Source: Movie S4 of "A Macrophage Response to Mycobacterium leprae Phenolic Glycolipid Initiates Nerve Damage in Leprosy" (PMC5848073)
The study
The authors inject Mycobacterium leprae, or the related M. marinum with or without an M. leprae surface glycolipid, into the spinal cord of transparent zebrafish larvae, and image myelin, axons and macrophages to study how nerve injury begins.

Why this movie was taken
It is a baseline without injection or infection, for comparison with larvae injected with buffer or bacteria. The larva is mbp:eGFP-CAAX;mpeg1:Brainbow, 4 days post-fertilization, imaged by time-lapse confocal microscopy in the spinal cord next to the cloaca. Green is the membrane of myelinating glia, shown as the fluorescence image. Red is macrophages, shown as computer-rendered surfaces. The blue rendered overlay marks green autofluorescence from the skin dorsal to the myelinated axons; it is not a cell marker. Single panel; an arrow added by the authors may appear. The printed clock is relative and runs from 0:00:00 to 5:15:00, apparently h:min:s. Scale bar, where shown, 10 µm.

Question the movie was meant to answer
In an undisturbed larva, where are macrophages relative to the myelin, and what do they do over several hours?

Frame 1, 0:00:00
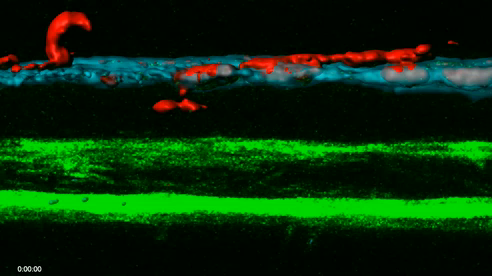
In this uninjected larva, the myelinating glia are wrapping spinal axons while the macrophages sit apart from them, mostly along the dorsal skin. Oligodendrocytes extend membrane sheets that spiral around axons and compact into myelin, which speeds conduction and supports the axon. The mbp reporter tags this glial membrane, so the axons and neuronal cell bodies are unlabelled. The ventral tract is a thick, continuous band, whereas the dorsal tract is thinner and patchy, with sparse label between them. This fits a 4-day cord still adding myelin; in zebrafish, large ventral axons are generally among the first wrapped.

Macrophages are motile phagocytes that survey tissue and clear debris and microbes. Here several lie stretched along the autofluorescent skin layer, one curls dorsally away from it, probably into the fin fold, and a small one lies deeper, between skin and dorsal tract. None visibly touches myelin, although rendered surfaces can miss fine processes.

The injected larvae will test whether bacteria bring macrophages onto the myelin and whether nerve injury follows, so this one shows how much contact occurs without provocation. The tracts look intact, with no obvious swellings protruding from them. One frame cannot show whether these macrophages are patrolling or resident; their elongated shapes are compatible with either.

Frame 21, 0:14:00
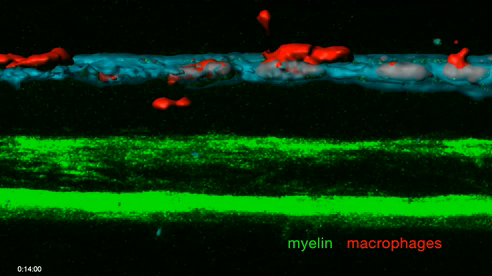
The skin macrophages are actively surveying, remodelling their bodies within minutes while the myelin beside them stays unchanged. The long macrophage stretched along the skin, possibly two cells end to end, has pulled in its far end by 7 minutes and become short and thick by 14. A knob now stands dorsal to it on a faint thread, probably a new protrusion. The macrophage that curled dorsally first shortens, then lies flat along the skin, and another cell or part of one appears farther along.

Extension and withdrawal at this pace fit actin-driven protrusion with myosin-driven retraction, which lets a phagocyte sample nearby tissue. So these cells are not static, although reshaping alone does not distinguish resident sampling from travel.

The deeper macrophage stays put and only loses its thin end, without approaching the dorsal tract. Both tracts keep their continuity, and no macrophage visibly contacts them; their slight common displacement is drift.

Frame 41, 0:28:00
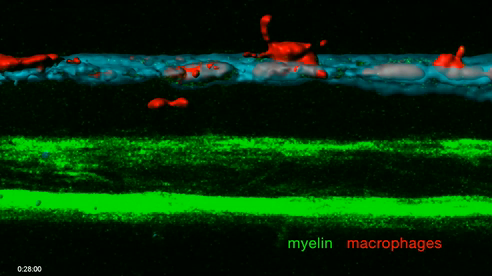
The central skin macrophage is probing in several directions while holding its position, which looks more like local surveillance than migration. By 21 minutes it has drawn in the lobe lying along the skin and raised a blunt arm. By 28 minutes that arm has largely withdrawn, and a knobbed end now reaches into the skin layer. Its dorsal knob stays in place as a stalk thickens between it and the cell, supporting the earlier idea of a protrusion, though a touching second cell remains possible. Repeated actin-driven extension from a retained cell body would let it sample new tissue without leaving its site.

The macrophages at either end of the skin also reshape. Small pieces beside them and the central cell are probably tips on processes too thin to render, rather than shed fragments.

The deeper macrophage keeps its two-lobed form and its distance from the dorsal tract. Both tracts remain continuous, so vigorous probing is normal here and does not by itself involve myelin.

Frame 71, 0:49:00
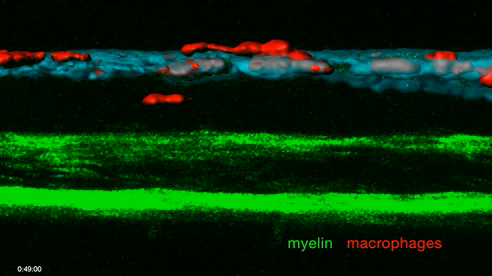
The central skin macrophage redirects its probing, giving up its dorsal arm and reaching along the skin instead. The arm and knob are gone by 35 minutes, apart from a speck, as the body flattens. A lobe then lengthens along the skin until, by 49 minutes, a long process ends in a swollen tip, while the thicker body stays near its original site. The arm's rapid loss favours a retracted protrusion over a second cell. A separate piece ahead of the lobe at 42 minutes, followed by a continuous process there, supports thin unrendered links. Probably, actin assembly shifted to a new front as the old arm contracted, letting a mostly anchored cell sample another stretch of skin.

The macrophage farther along the skin withdraws its upright projection, and another cell or part of one appears beyond it. The deeper macrophage changes only its tip. Neither myelin tract visibly changes or gains macrophage contact, so surveillance remains centred on the skin.

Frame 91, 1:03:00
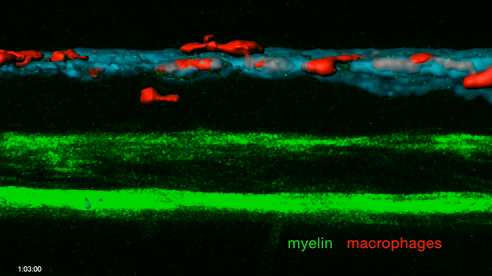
The central skin macrophage now shifts its body along the skin, following the process it had extended, so surveillance here includes short-range movement. By 56 minutes the process has a forked tip and a thin link to the body. By 63 minutes its thicker trailing part has drawn in toward that front, and a small new dorsal bud has appeared. This fits actin-driven extension at the front with myosin-driven retraction behind.

My earlier reading of one mostly anchored cell now looks too simple: a thick mass separates in the opposite direction and ends with its own process along the skin. It is probably a second macrophage, formerly overlapping the first and partly hidden by the skin rendering, though division cannot be excluded.

A third cell also begins to advance. The blunt front that was already at the limit of the view at 49 minutes lengthens along the underside of the skin by 63 minutes, and its visible part grows about threefold, so a macrophage is entering from beyond the field on the side facing the cord.

The deeper macrophage stays in place but gathers volume into one lobe, thinning the other. Neither myelin tract changes or gains visible macrophage contact; the specks on the ventral tract are overlay, not macrophages.

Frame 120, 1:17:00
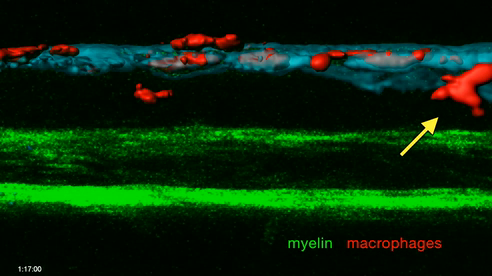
A large macrophage now extends from the skin into the deeper tissue toward the dorsal tract, the first clear excursion in that direction. Its blunt front, just inside the view at 63 minutes, advances as one thick lobe by 70 minutes (the authors' arrow marks it), then splits by 77 into several arms, one ending in a knob pointing ventrally. A single front breaking into competing protrusions suggests that actin assembly has shifted from directed advance to sampling in several directions. What draws it is unknown; without injection, this may be ordinary patrol. Most of the cell may lie outside the view, so extension cannot be separated from whole-cell migration.

The central macrophage's dorsal bud lengthens into a knobbed stalk at 70 minutes and is gone by 77, another brief probe. The deeper macrophage sprouts small projections in place.

A gap still separates the approaching cell from the dorsal tract. Both tracts stay continuous; slight dimming affects both, so it does not indicate local damage.

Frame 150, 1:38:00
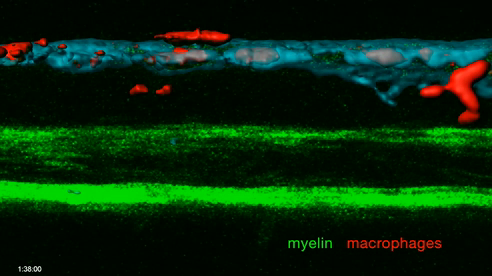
The large macrophage redirects its probing from along the cord to straight toward it, bringing a tip close to the dorsal tract without visible contact. By 84 minutes its competing arms have resolved into two, one stretched parallel to the tract with a knobbed tip. That arm is mostly withdrawn by 91 minutes, and by 98 the ventral arm has lengthened into a foot-like end, while the body stays beside the skin. This fits actin-driven growth of one arm as another contracts, so the cell is extending more than migrating. Its target is unknown, and the gap may hide fine processes.

The skin macrophage nearest it shrinks to a small rounded piece by 84 minutes and is no longer rendered by 91; it probably moved within the skin layer or out of detection, since death is not shown. The deeper macrophage smooths into a bar, then appears as two pieces, probably joined by an unrendered bridge, though division is possible.

Both tracts stay continuous, so even a close approach leaves no visible myelin change.

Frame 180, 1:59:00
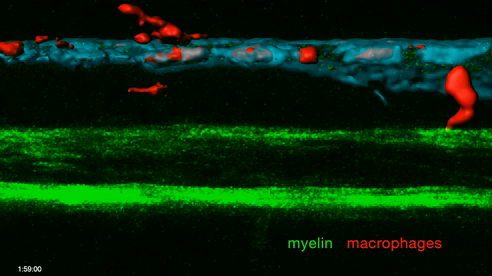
The large macrophage makes the first apparent contact with myelin, touching the dorsal tract with a slender tip while its body stays beside the skin. Its ventral foot tapers to the tract edge by 105 minutes, overlaps the myelin label slightly by 112, and still meets the edge at 119, a little less deeply. Meanwhile its side arm shortens to a hook and disappears as the body thickens, so the cell has probably withdrawn its competing protrusion and kept one stable, actin-supported process. In this view, true membrane contact cannot be told from a tip passing just over or under the tract. The myelin there stays continuous, and its brighter patch predates the tip's arrival, so brief touching looks compatible with intact myelin.

The deeper macrophage's pieces join, part and join again, favouring one cell with a thin bridge over division. Dorsal to the skin, a macrophage raises a long branched arm, and a rounded one reappears within the skin layer, possibly the cell lost from view earlier.

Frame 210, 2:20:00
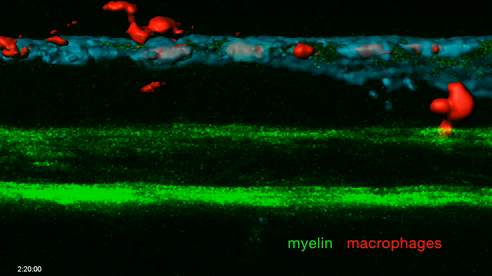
The large macrophage deepens its contact with the dorsal tract and begins to bring its body along, so this is now more than a probe extended from the skin. By 2:06 its contacting tip has thickened at the tract edge, and by 2:13 a rounded foot overlaps the myelin label, remaining there at 2:20 on a narrow neck. Meanwhile its dorsal end pulls ventrally and the body compacts, consistent with actin-driven advance and myosin-driven contraction behind, perhaps aided by adhesion at the foot. A side arm also appears by 2:06 and becomes a blunt lobe, so my earlier idea that the cell had settled on one process was premature; it still samples elsewhere.

Overlap in this view does not prove that the foot touches or enters the myelin. The tract beneath stays continuous, with no visible gap or swelling, so roughly half an hour of apparent contact has caused no obvious damage.

The deeper macrophage shortens in place, while the one dorsal to the skin keeps reshaping its arm.

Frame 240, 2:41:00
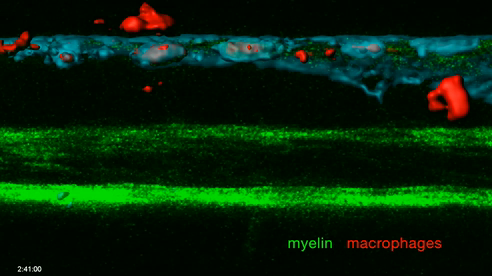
The large macrophage lets go of the dorsal tract, so its apparent contact with myelin was a visit of about 40 minutes. Its foot still overlaps the myelin label at 2:27 but is gone by 2:34, leaving a clear gap. Such quick withdrawal fits loss of adhesion with myosin-driven contraction of the neck, though a neck too thin to render could remain. The body, which had followed the foot toward the tract, shifts back toward the skin from 2:20 to 2:41, so its advance ends with the foothold. It curls into a C, then sends out side arms that enclose a small space by 2:41, so sampling has turned back to the tissue between skin and cord.

The myelin it touched remains continuous, with its bright patch intact and no dimmer, relative to the rest of the tract, than before the visit. No visible piece is carried away, so this contact looks like surveillance rather than engulfment.

The macrophage dorsal to the skin gathers its long arm into a compact, lobed mass. The deeper one thins at 2:34 into three specks strung along the cord, over a longer stretch than its earlier body, and at 2:41 shows two near its old site. It has probably stretched too thin to render; death is not shown.

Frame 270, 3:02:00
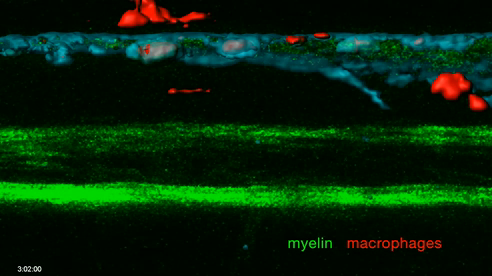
The large macrophage stays near the skin after leaving the myelin and keeps probing the tissue around it, without returning to the dorsal tract. By 2:48 its C-shaped body has rounded up and sent one slender arm along the cord. That arm is mostly withdrawn by 2:55, and by 3:02 the cell bears several blunt lobes. Such turnover suggests that actin assembly moves between fronts while contraction clears old ones. A separate rounded piece now lies on the side opposite the lost arm; it could be a lobe on an unrendered bridge, a second macrophage arriving or a division product.

The deeper macrophage changes site. By 2:48 most of its visible volume is a small spindle about one body length farther along the cord, with only specks left behind; by 3:02 it is a thin, knob-ended strand there and the old site is empty. With the row of specks seen earlier, this fits a cell that stretched thin, moved its contents to the leading end and drew in its rear, although a second cell taking its place is possible. The macrophage dorsal to the skin extends a new process parallel to it.

The previously touched myelin remains continuous with its bright patch intact, so the visit has left no visible injury 20 to 30 minutes later.

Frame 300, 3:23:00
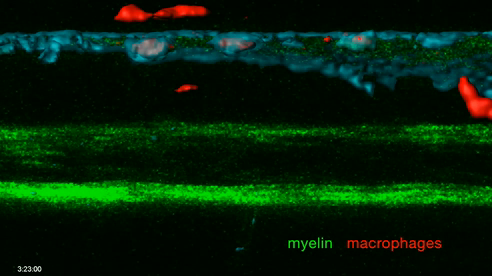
The large macrophage makes a second, briefer approach to the myelin while moving its bulk along the cord and partly out of view. By 3:09 a narrow neck joins its skin-side mass to the formerly separate piece, which has enlarged and sends a short foot to the edge of the dorsal tract. This favours a lobe on an unrendered bridge, although a second macrophage touching it remains possible. The foot meets the tract beyond the bright patch, nearly two tract widths along the cord from the first contact, so the cell samples a new site rather than going back to the old one. By 3:16 the foot has drawn back, and by 3:23 the skin-side end has narrowed and followed the leading mass. Cell contents have probably flowed into the actin-supported front as myosin contracted the rear, so this is migration as well as probing, and my view that the cell was staying put no longer holds.

The macrophage dorsal to the skin stretches along it, then withdraws its far end and upright arms, leaving two lobes on a thin bridge. The deeper one shortens into a small spindle.

Both tracts remain continuous, with no visible change where the foot touched.

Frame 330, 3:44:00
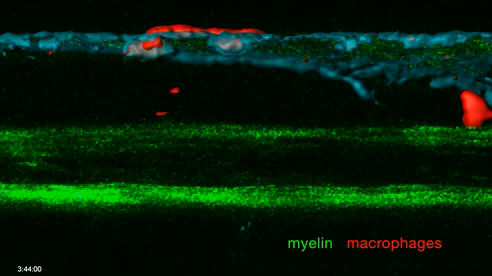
The large macrophage makes its deepest visit to the myelin yet, pushing a knob into the dorsal tract and withdrawing it within about 14 minutes. A small tip lies among the myelin label by 3:30 and swells by 3:37 into a round knob on a thin neck. By 3:44 the knob is gone, and the cell's broad base rests at the tract edge. Knob and label intermingle, which suggests a similar depth, but this view cannot show whether the knob entered between sheaths or took up membrane. Meanwhile the skin-side tail narrows and draws in, so the body compacts beside the tract, consistent with rear contraction.

The myelin remains continuous where the knob lay, with no visible gap, which again favours sampling without obvious damage.

Dorsal to the skin, the macrophage's lobes, briefly joined by another piece, settle into a long flat shape along it. The deeper macrophage stretches into a strand, then shows only two specks, one closer to the tract, probably linked by an unrendered process.

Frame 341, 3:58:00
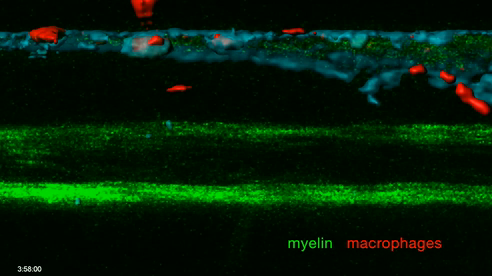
The large macrophage leaves the myelin again and returns its volume to the skin, so its deepest visit also ended in withdrawal. By 3:51 its base has lifted off the dorsal tract and the cell has become an oblique, two-lobed body with a gap beneath it. By 3:58 it has thinned into a row of pieces leading up along the underside of the skin, probably one stretched cell with bridges too fine to render, though separate cells or fragments cannot be excluded. Adhesion at the tract has probably been released as actin assembly shifted to a new front on the skin side. The visited myelin stays continuous.

The flat macrophage dorsal to the skin shortens, then is gone from its place by 3:58, when a lobed mass lies farther dorsally; it has probably moved off the skin, although a new arrival is possible. Another macrophage moves into view along the skin. The deeper macrophage's two specks give way to one spindle, consistent with its tract-side process being drawn in.

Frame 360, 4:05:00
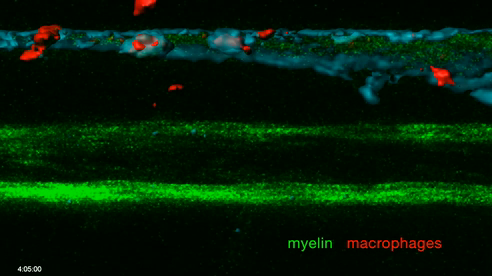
The large macrophage has pulled itself together against the underside of the skin, completing its withdrawal from the myelin. The row of pieces seen at 3:58 has become one compact, angular body with short points, beside a single tiny speck. This favours one stretched cell with bridges too fine to render, rather than fragments or several cells. Its ventral end was probably drawn up by myosin-driven contraction while the skin side stayed attached. The body covers less than half the area of the pieces combined, so some of it may lie within the skin layer or below detection.

Farther along the skin, the macrophage that had just come into view on the skin surface now spans the layer, with a second lobe on its inner side. This suggests that cells can probe through this layer, although the view cannot resolve depth. The deeper macrophage shortens, and a speck reappears on its tract side, probably the tip of another thin process.

No macrophage visibly contacts either tract, and the myelin visited earlier remains continuous about 20 minutes after the knob withdrew.

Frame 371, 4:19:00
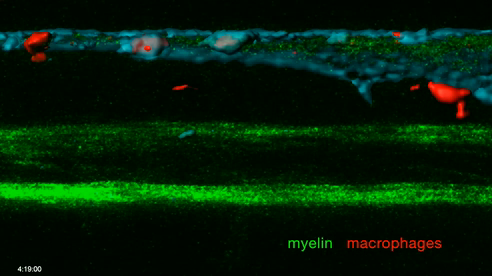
The large macrophage starts another excursion from the skin toward the myelin, so its withdrawal was a pause between probes rather than the end of its visits. By 4:12 its compact body has opened into three parts: a lobe still at the skin, a ventral lobe and a slender arm along the cord. By 4:19 these have merged into a smooth, thicker body just beneath the skin, with a short knobbed process pointing at the dorsal tract. The slender arm is gone except for a small piece, probably its tip on an unrendered thread. The cell has probably contracted one protrusion while actin assembly builds another. Its larger rendered volume supports the idea that part of it was hidden within the skin or below detection.

A gap still separates the new process from the tract, and the myelin there remains continuous. The lobed macrophage dorsal to the skin leaves the view, while the deeper one stays a small spindle and loses its tract-side speck.

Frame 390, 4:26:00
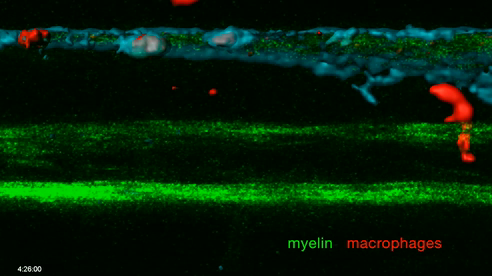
The large macrophage now reaches right across the dorsal tract, its farthest excursion in the movie so far. Within one seven-minute step, its short process has become a long arm that crosses the myelin and ends in a foot in the sparsely labelled region between the tracts. The body stretches and curves down to the tract edge, where a second, blunt tip rests, while its upper end stays near the skin. Cell contents have probably flowed into an actin-driven front as the rear remained anchored.

Myelin label intermingles with the arm where they cross, so the arm probably does not lie wholly in front of the tract. It could slip between sheaths or run along the cord's surface; this view cannot decide. The tract stays continuous on both sides, with no visible gap or swelling.

The deeper macrophage's spindle gives way to two separated specks, probably ends of one thinned cell. Farther along the skin, a macrophage loses its inner lobe, and another enters the view dorsally.

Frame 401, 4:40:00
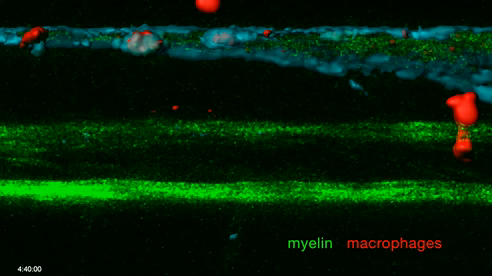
The large macrophage holds its arm across the dorsal tract for at least 14 minutes and now brings its body in behind it. By 4:33 the second tip at the tract edge has been drawn in and the foot appears as a separate piece. By 4:40 foot and arm are continuous again and the far end is broader, which favours one process with a bridge too thin to render over a shed fragment. The skin-side lobe meanwhile shortens and the body gathers at the tract's dorsal edge. Contraction of the rear has probably pushed cell contents toward a foot anchored beyond the myelin, although the reach has not increased, so this is not yet passage of the whole cell.

Myelin label still intermingles with the arm, and the tract stays continuous on both sides, so prolonged crossing causes no visible damage. The deeper macrophage's specks now lie closer to the dorsal tract without touching it, suggesting that its thin processes are sampling there.

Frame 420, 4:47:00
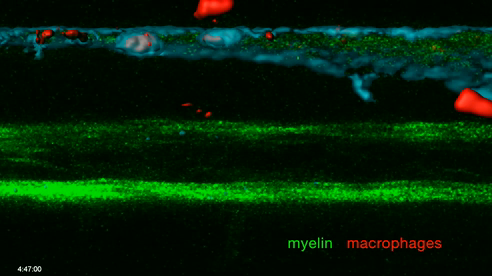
The large macrophage pulls its arm out of the dorsal tract and turns away along the cord, so even its longest reach across the myelin ends in withdrawal. Within one seven-minute step, arm and foot are gone, and the body becomes a thick, smooth lobe between skin and tract that runs out of view. Adhesion at the foot was probably released, and contraction drew its contents back as a new front formed along the cord, possibly beyond the view. The body's move toward the tract was therefore not the start of a passage through it.

The myelin that the arm crossed remains continuous, with no visible gap or macrophage remnant, which favours passage between or beside sheaths without obvious damage. Its label is about a tenth weaker, relative to the rest of the tract, than before the crossing, a change within the scatter between time points and in a stretch that was already fading toward the edge of the field, so it does not show loss of myelin.

The deeper macrophage appears as three specks in a slanting row, probably one thin cell still short of the tract. At the far end of the skin, a macrophage now appears as two rendered pieces, probably by stretching, and the one dorsal to the skin moves farther into view.

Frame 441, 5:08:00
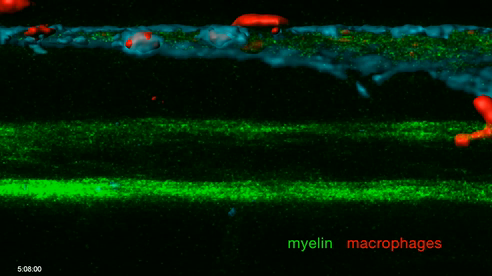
The large macrophage reaches into the dorsal tract again, about 20 minutes after letting go, so retreat and return look like a repeating cycle of surveillance. By 4:54 it shows only a compact lobe under the skin. By 5:01 an arm runs from that lobe to the tract edge, and by 5:08 the arm bends along the cord within the myelin label, ending in a knob at the tract's ventral margin. Actin-driven growth probably steers the tip along the axons while the body stays anchored near the skin. Part of the cell lies out of view, so a second macrophage could contribute. Label mixes with the arm, but the myelin on the visible side stays continuous.

Dorsal to the skin, a macrophage stretches into pieces, then flattens into one smooth body on the surface, suggesting it has spread there. The two pieces at the far end of the skin rejoin, favouring one stretched cell. The deeper macrophage gathers into a spindle, then fades to specks farther from the tract.

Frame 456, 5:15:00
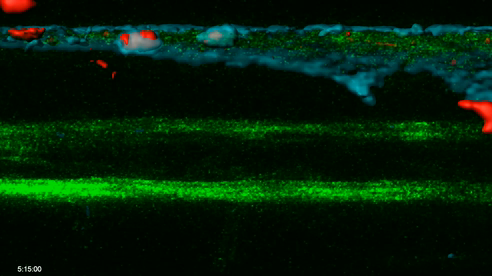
The large macrophage pulls its arm out of the dorsal tract but keeps a blunt foot over the myelin, so the movie ends during a visit. Within one seven-minute step, the knobbed arm along the axons is gone and a new process points along the cord just beneath the skin. Actin assembly has probably shifted to this front as the old arm contracted. Myelin label persists where the arm lay, with no obvious gap, and the neighbouring bright patch remains. The label at that end does drop by about a third in this step, but the ventral tract below it, which the arm did not reach, drops as much, so a shift of focus or position is a better explanation than myelin loss at the arm.

The flat macrophage dorsal to the skin has vanished, so the spreading I inferred was at most brief; it probably moved away or out of detection. Two small pieces now lie nearer the skin and well along the cord from the deeper macrophage's last specks; it has shifted away from the tract, or this is another cell.

Over five hours, macrophages mostly patrol near the skin, and one repeatedly visits myelin without visible damage. In other uninjured larvae about a day younger, a subset of spinal mpeg1-labelled cells also patrols the cord without engulfing neuronal structures [PMC4553390]. Contact alone therefore does not indicate injury, although subtle membrane or axonal changes would be missed here.

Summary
Myelinating glia maintain continuous dorsal and ventral tracts, while macrophages continually reshape and survey nearby tissue, mainly along the skin. Their turnover of protrusions fits actin-driven extension and contractile withdrawal, neither of which is labelled here. From 0:00 to 1:03, skin macrophages probe, and one shifts a short way along the layer. A large macrophage, at the limit of the view since 0:35, extends toward the cord from about 1:03 and appears to touch dorsal myelin from about 1:45 to 2:27. It withdraws, migrates a short way along the cord, then touches a new site briefly at 3:09 and pushes a knob into the label there at 3:30–3:37. After retreating to the skin by 4:05, it sends an arm across the dorsal tract at 4:26–4:40, withdraws by 4:47, and reaches in again from 5:01 to the end. A smaller, deeper macrophage samples between skin and cord without visible myelin contact and moves about one body length along the cord between 2:34 and 3:02. Both tracts stay continuous. Dorsal label falls by more than half over the movie, also where no macrophage comes near, and the ventral tract dims too, probably through bleaching or focus, so fading does not demonstrate demyelination.

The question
In this undisturbed larva, macrophages lie mainly along or near the skin, dorsal to the myelin, and repeatedly extend, retract and move short distances. Frames at 0:00 and 3:02 show separation; those from 1:45–2:27, 3:09, 3:30–3:44, 4:26–4:40 and 5:01–5:15 show contact or overlap with the dorsal tract. Each of the first four visits ends in withdrawal; the last continues as the movie ends. No gap, swelling or carried-off myelin is visible, and the first site keeps its brightness relative to the rest of the tract. In the other uninjected larva, Movie S3, a macrophage slides along the dorsal tract for about an hour and leaves its brightest stretch in place. The movie answers location and behaviour clearly for this larva, but only partly for contact and harmlessness: one view leaves depth uncertain, axons are unlabelled, the ventral label is saturated at first, and one macrophage, partly out of view, makes the visits. In other work on uninjured 3-day cords, about 30% of mpeg1-labelled cells patrol along the cord [PMC4553390], so movement without injury is expected.

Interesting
1. One macrophage, probably the same cell, visits the dorsal tract five times. The first contact is on a bright myelin patch; the later ones cluster nearly two tract widths farther along the cord. This looks more like a foraging path than attachment to one target, though a local cue or anchorage near the second site is possible. The change of site is clear; preference is not, because the view ends just beyond it. Track single-colour cells in many larvae over a wider field and compare visits with randomized positions.

2. Its arm crosses the dorsal tract at 4:26–4:40 and leaves no visible gap. It may pass between sheaths or along the cord's surface. Withdrawal is clear; the route is uncertain. Label at and just beyond the crossing fades slightly more than the rest, but this began earlier and lies at the edge of the field. Faster volumetric imaging with membrane, axon and cord-boundary labels, then correlative electron microscopy, could decide and detect small myelin uptake.

3. The autofluorescent skin layer carries a projection toward the cord, first seen as a faint strand and then a fork at 1:24–1:38, a thin strand at 3:02, a spike at 4:19 and a thicker wedge at 5:15. Its tip stays near one tissue position throughout, so it is probably a fixed structure, such as a pigment-cell process or connective strand, whose outline varies with focus and rendering; this is a guess. Spectral imaging, pigment-cell reporters and raw stacks would test it.

